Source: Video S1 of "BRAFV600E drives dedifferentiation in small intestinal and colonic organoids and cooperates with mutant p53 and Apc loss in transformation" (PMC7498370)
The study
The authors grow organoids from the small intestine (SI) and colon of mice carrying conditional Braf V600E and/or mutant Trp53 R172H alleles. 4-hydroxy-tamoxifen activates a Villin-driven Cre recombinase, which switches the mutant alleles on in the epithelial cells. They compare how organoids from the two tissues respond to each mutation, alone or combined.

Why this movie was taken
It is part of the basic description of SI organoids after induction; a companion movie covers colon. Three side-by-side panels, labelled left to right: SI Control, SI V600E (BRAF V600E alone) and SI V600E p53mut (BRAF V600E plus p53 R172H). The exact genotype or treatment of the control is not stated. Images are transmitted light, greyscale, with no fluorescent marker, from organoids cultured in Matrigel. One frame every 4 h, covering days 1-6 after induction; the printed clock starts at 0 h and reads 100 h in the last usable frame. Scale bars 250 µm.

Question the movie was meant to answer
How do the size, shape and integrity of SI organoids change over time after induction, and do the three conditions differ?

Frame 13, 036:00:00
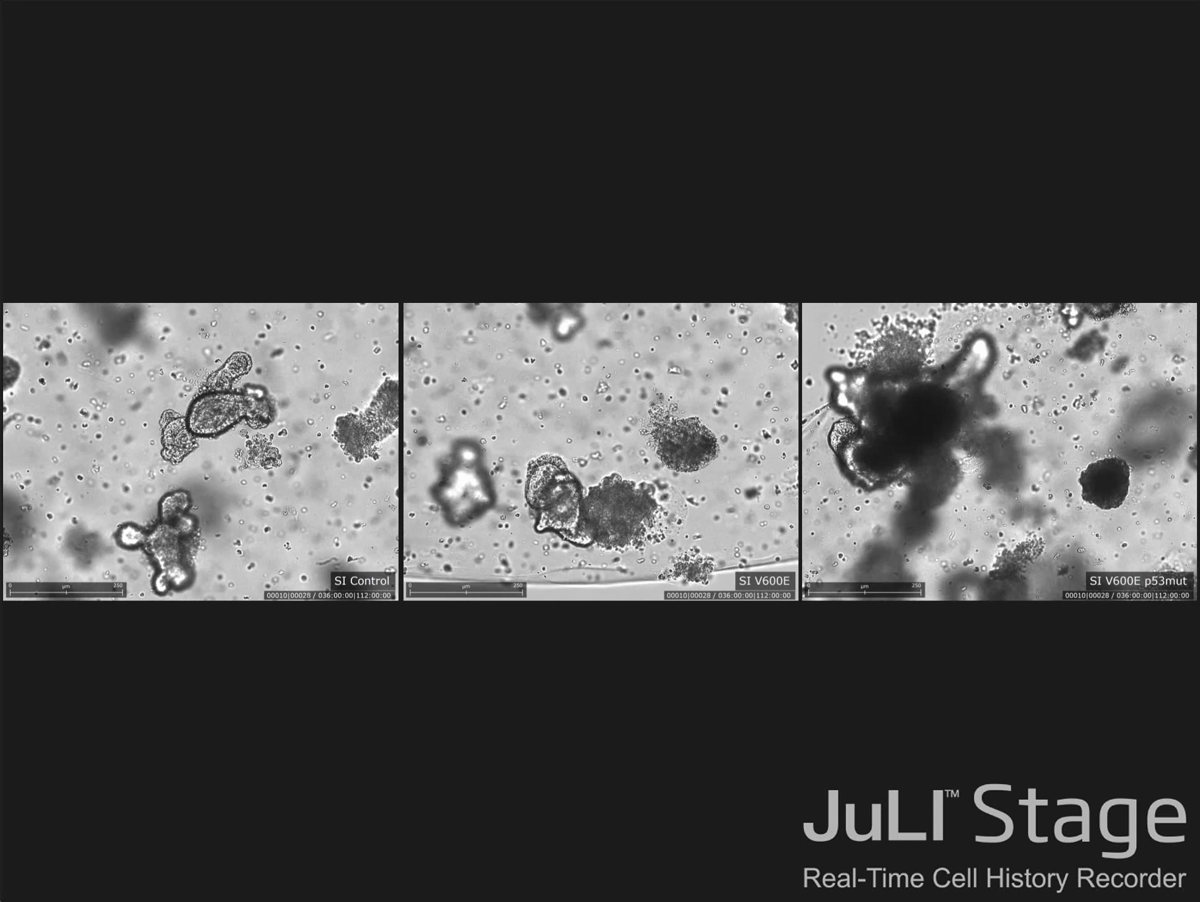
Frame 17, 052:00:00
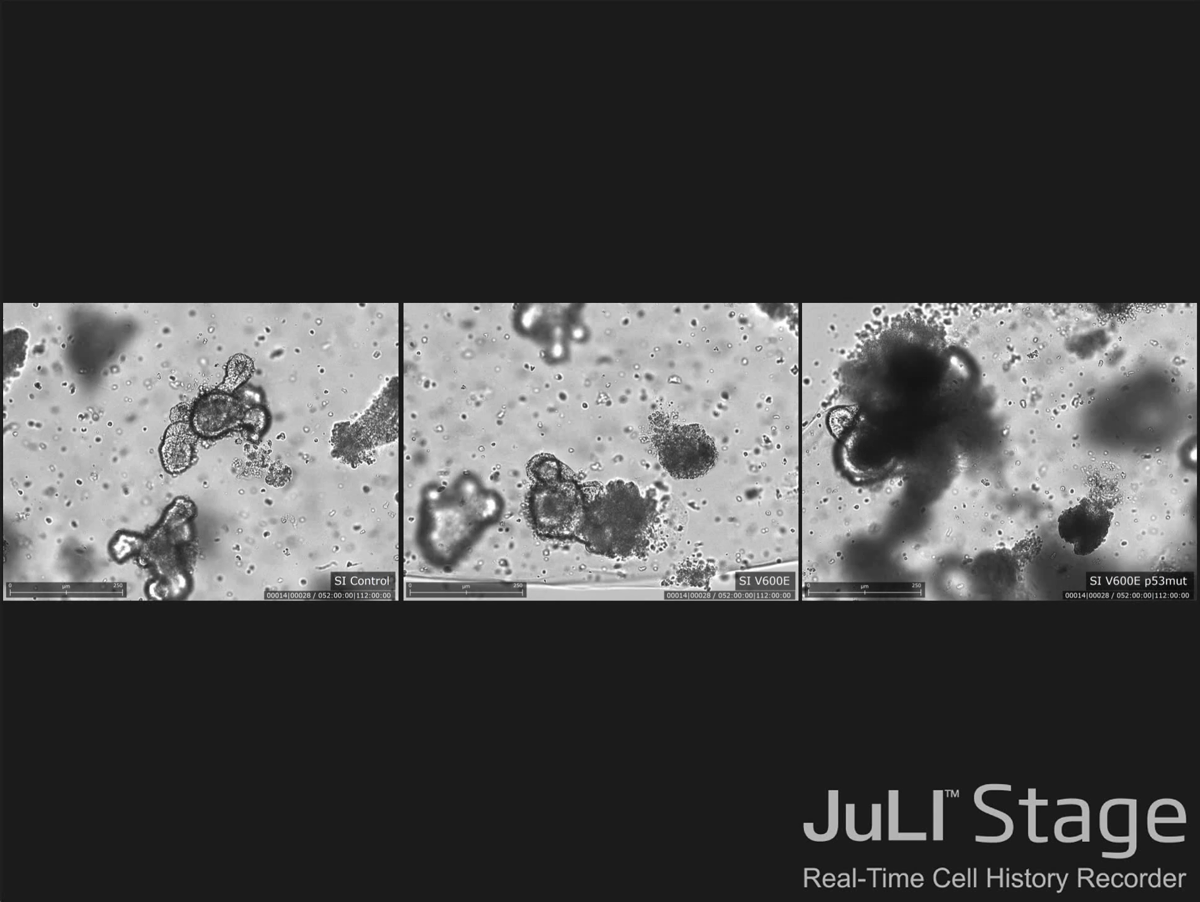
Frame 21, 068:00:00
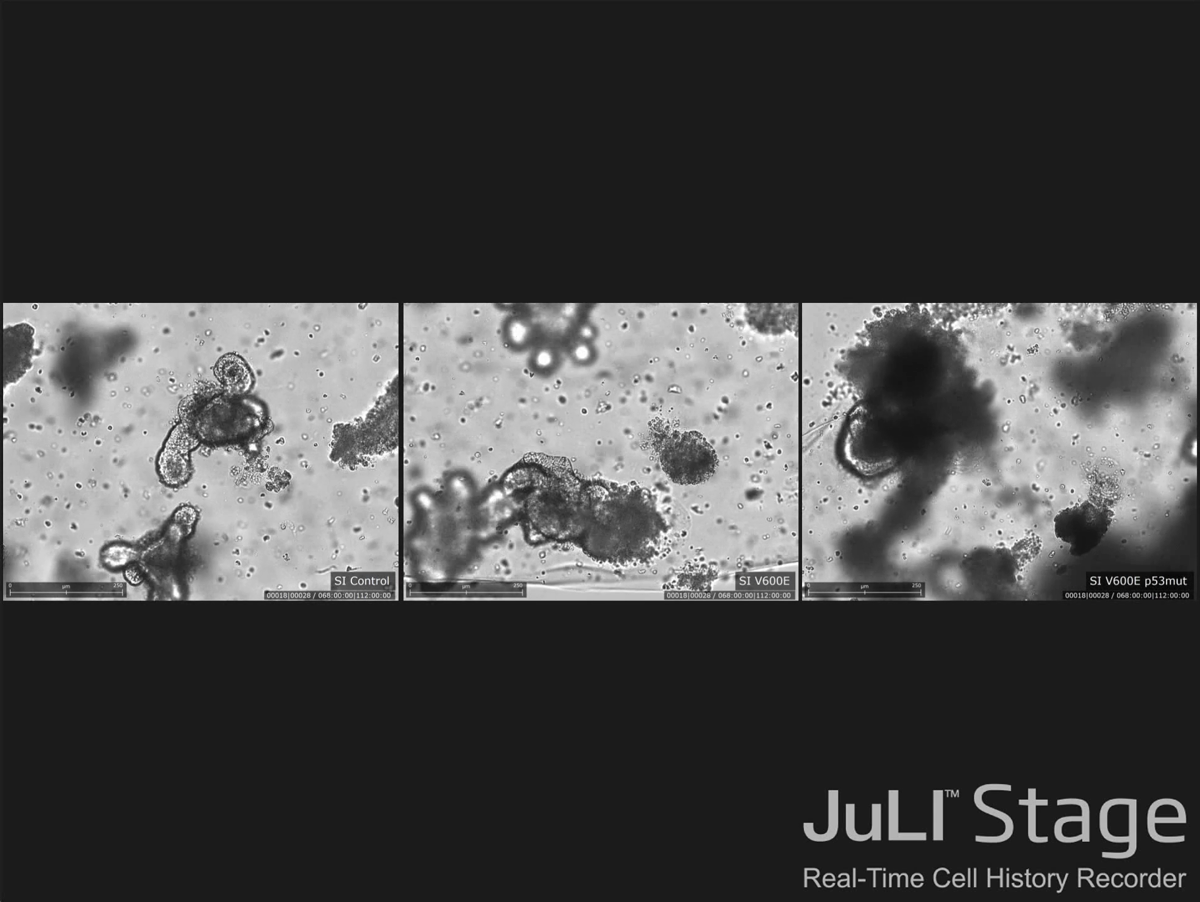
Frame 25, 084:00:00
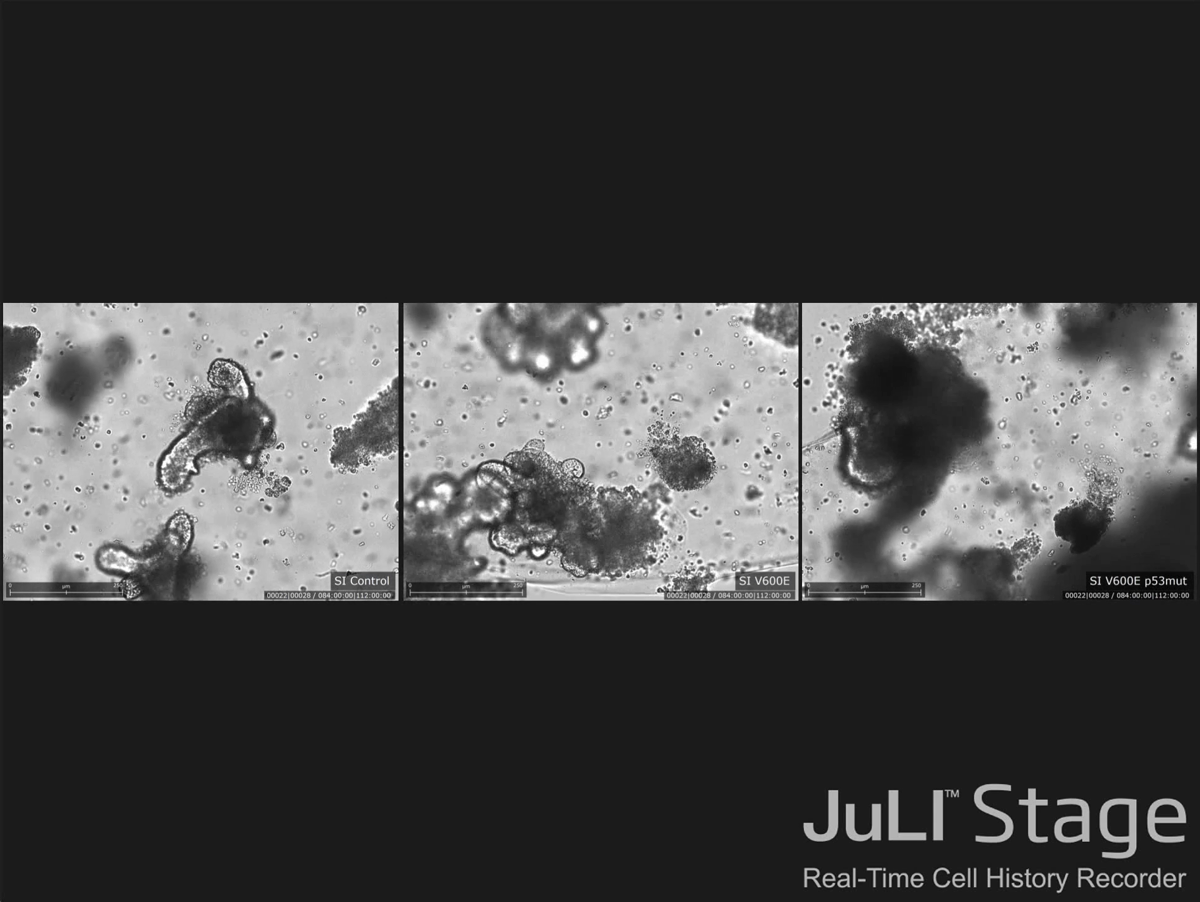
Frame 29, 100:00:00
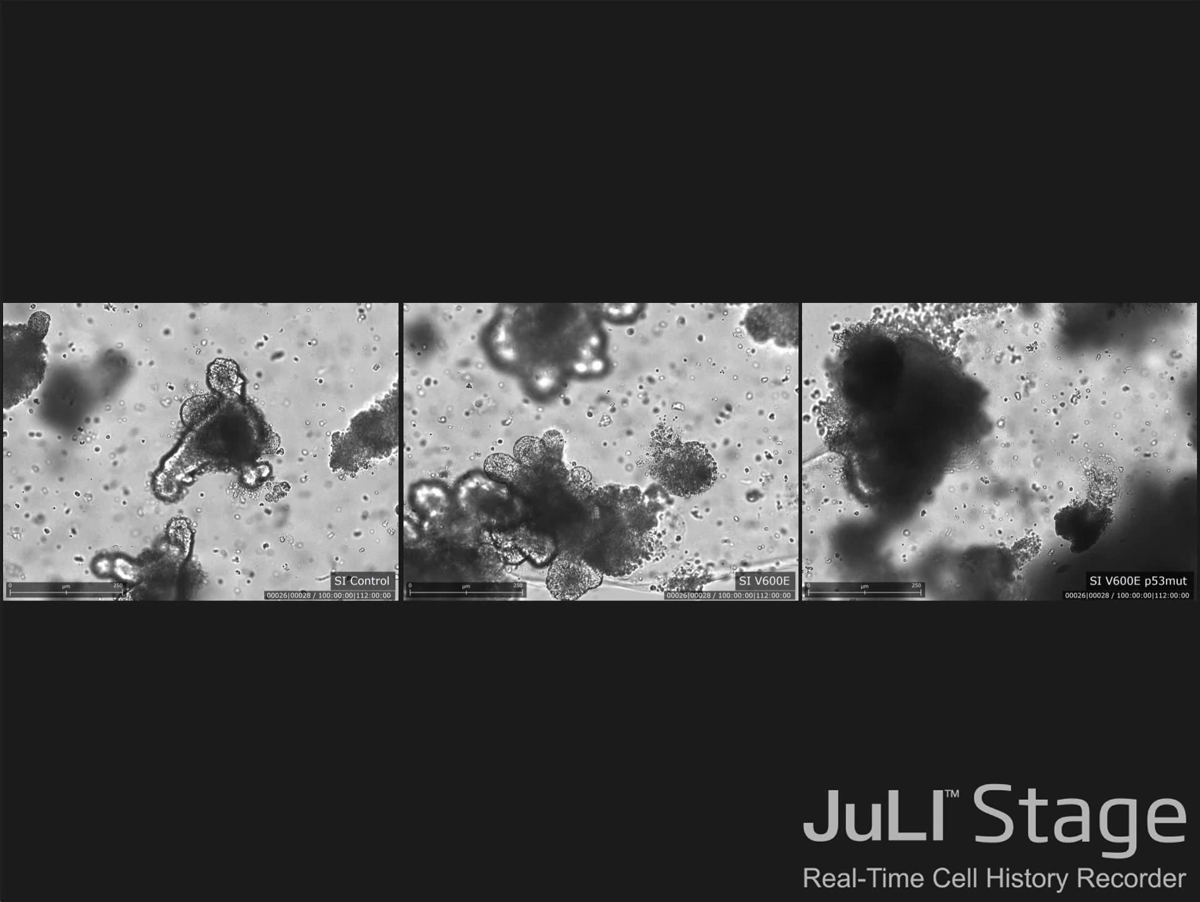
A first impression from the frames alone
Streaks converge on the double-mutant mass, as if it pulls and wrinkles the gel. Seen: at 0-16 h the edge is a smooth arc passing the mass. From about 28 h several thin, nearly straight streaks converge on the left lobes, and they persist beside the mass to 100 h. Over the same period the bright lobes shorten and the surviving bulge narrows. My notes treated the line only as a boundary. Inference: the epithelium may be contracting and straining the Matrigel, so lobe loss could partly be active contraction rather than passive collapse. Established: contractile tissue can align or wrinkle a soft matrix. Alternatives are gel retraction, a fold from plating, or a scratch uncovered as the edge moves.

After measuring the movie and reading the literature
Gel-edge folds beside an organoid; pulling unproven
The streaks beside the one double-mutant organoid at a gel edge look like folds in a Matrigel rim that was already sliding inward before they stood out; the wider gel shows no clear pull toward the organoid for 72 h, but a short-range pull on the rim cannot be ruled out.

One large double-mutant small-intestinal organoid lies close to the edge of its Matrigel dome. The first reader saw streaks converging on it from about 28 h and suggested that the epithelium contracts and wrinkles the gel. The decisive tests, an organoid-free gel edge and blocking myosin, are absent, so cause stays untested.

The streaks are real, but their history differs. The edge moves from the first interval, from row 400 at 0 h to 453 at 100 h, while debris outside the gel stays put. A faint line parallel to the edge is already there at 0 h. The fan becomes obvious at about 24 h, when a lobe moving outward meets the retreating edge. The two upper bright lobes were then near their largest and collapsed after 32-36 h. Lobe loss follows the onset of streaks, although both continue together later.

Gel debris serves as natural beads. It drifts in all three panels and is slowest in the double mutant. Across 253 tracks over 0-72 h, uniform drift toward the edge explains 37% of squared displacement and a sink at the mass adds nothing (0.07 px per 24 h, 95% -0.46 to 0.58). An artificial sink of 5 was recovered as 5.07, so the test works at that scale.

Close to the streaks the result is different. Within 25 px of the edge at 24-48 h, 5 of 6 tracks move toward the left lobe and none moves outward, while 18 of 18 tracks at 60-130 px move outward. Rim and interior therefore converge, which would fold the rim. That convergence fits a receding rim meeting outward creep, and it also fits a short-range pull. A small sink appears across the field at 72-100 h (0.57, 0.13 to 0.97), and the outward drift on the left then stops. Both count against simple creep.

The only other gel edge, in the BRAF-only panel, also splits into several lines beside growing organoids but does not recede. Videos S2 and S3 show no edge in sampled frames.

My reading, inferred, at about 70%: folds in a receding, creeping gel rim, deformed passively by a growing organoid. Active local pulling keeps about 17%. With one field per genotype nothing follows about p53.

The paper's figure for this experiment, S1d, shows lobed and disintegrating organoids with no visible gel edge; S2, S7 and Fig. 4 show none either. The nearest paper opened, PMC10742020, reports cellular projections through Matrigel. What remains is a culture effect to bear in mind when judging lobes near a dome edge.

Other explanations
(a) Active epithelial contraction pulling the rim, about 17%. For: rim tracks move toward the lobe at 24-48 h (5 of 6), edge and deeper gel converge beside it, and a small sink appears at 72-100 h. Against: no net sink in any of the three 24 h windows before 72 h, edge motion precedes contact, and the 2 lobes were enlarging at onset. The rim tracks may only report the recession of the edge to which they are attached, so they do not separate this from the main reading. 
(b) Passive pushing or peeling by the growing mass: a likely part of the main explanation rather than a separate case. For: lobes approach the edge, which later crosses the mass, and loose cells lie outside; V600E lines multiply beside growing organoids. Against: recession begins before contact. 
(c) Local digestion of gel, about 7%; untested. 
(d) Scratch in the plastic, about 4%. Against: the lines move while outside debris is still. 
(e) Stage drift or compression, under 2%; same evidence.

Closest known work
Nearest opened: PMC10742020 (passages read). BRAF V600E, Smad4-null tumour organoids cross Matrigel and form projections joining neighbours; those are cellular (GFP). The lines here follow the gel edge and one predates contact, but with no marker I cannot prove they are acellular. 
PMC10300005 (passages read): organoids grow larger at the edges of surface-attached domes; same setting, no wrinkling reported in the passages. 
PMC7498370 (source, passages read): same movie, no gel-edge report found. 
PMC12914736 (not opened, abstract only): review of 3D traction microscopy in gels, the right test. 
PMC4582177 (not opened, abstract only): contractile mammary structures in floating collagen; shows epithelium can contract in a gel. 
Sachs et al. 2017 (intestinal organoids fusing into tubes in floating collagen): seen only as a citation. 
Left as new: only an undescribed culture effect, fold lines at a Matrigel rim beside organoids, in two panels of one movie.

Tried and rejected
My earlier statement that debris left of the mass moves outward and not toward the mass was wrong and is withdrawn: 33 of 36 tracks move outward, yet 29 of 36 also have a component toward the mass centre, because most start below it. Raw displacement medians mix fast and slow particles. Windowed inward components were slightly positive; fitting uniform drift with a sink removed this for 0-72 h but not for 72-100 h (0.57, 0.13 to 0.97). The outward drift on the left stops or reverses at 72-100 h (10 of 16 tracks inward at 60-130 px), which the creep reading does not predict. Rim tracks at 0-24 h (n 11), 48-72 h (n 7) and 72-100 h (n 4) have wide intervals that include zero. Automatic streak counts are contaminated by debris. S2 and S3 show no gel edges; rings in S3 surround organoids.

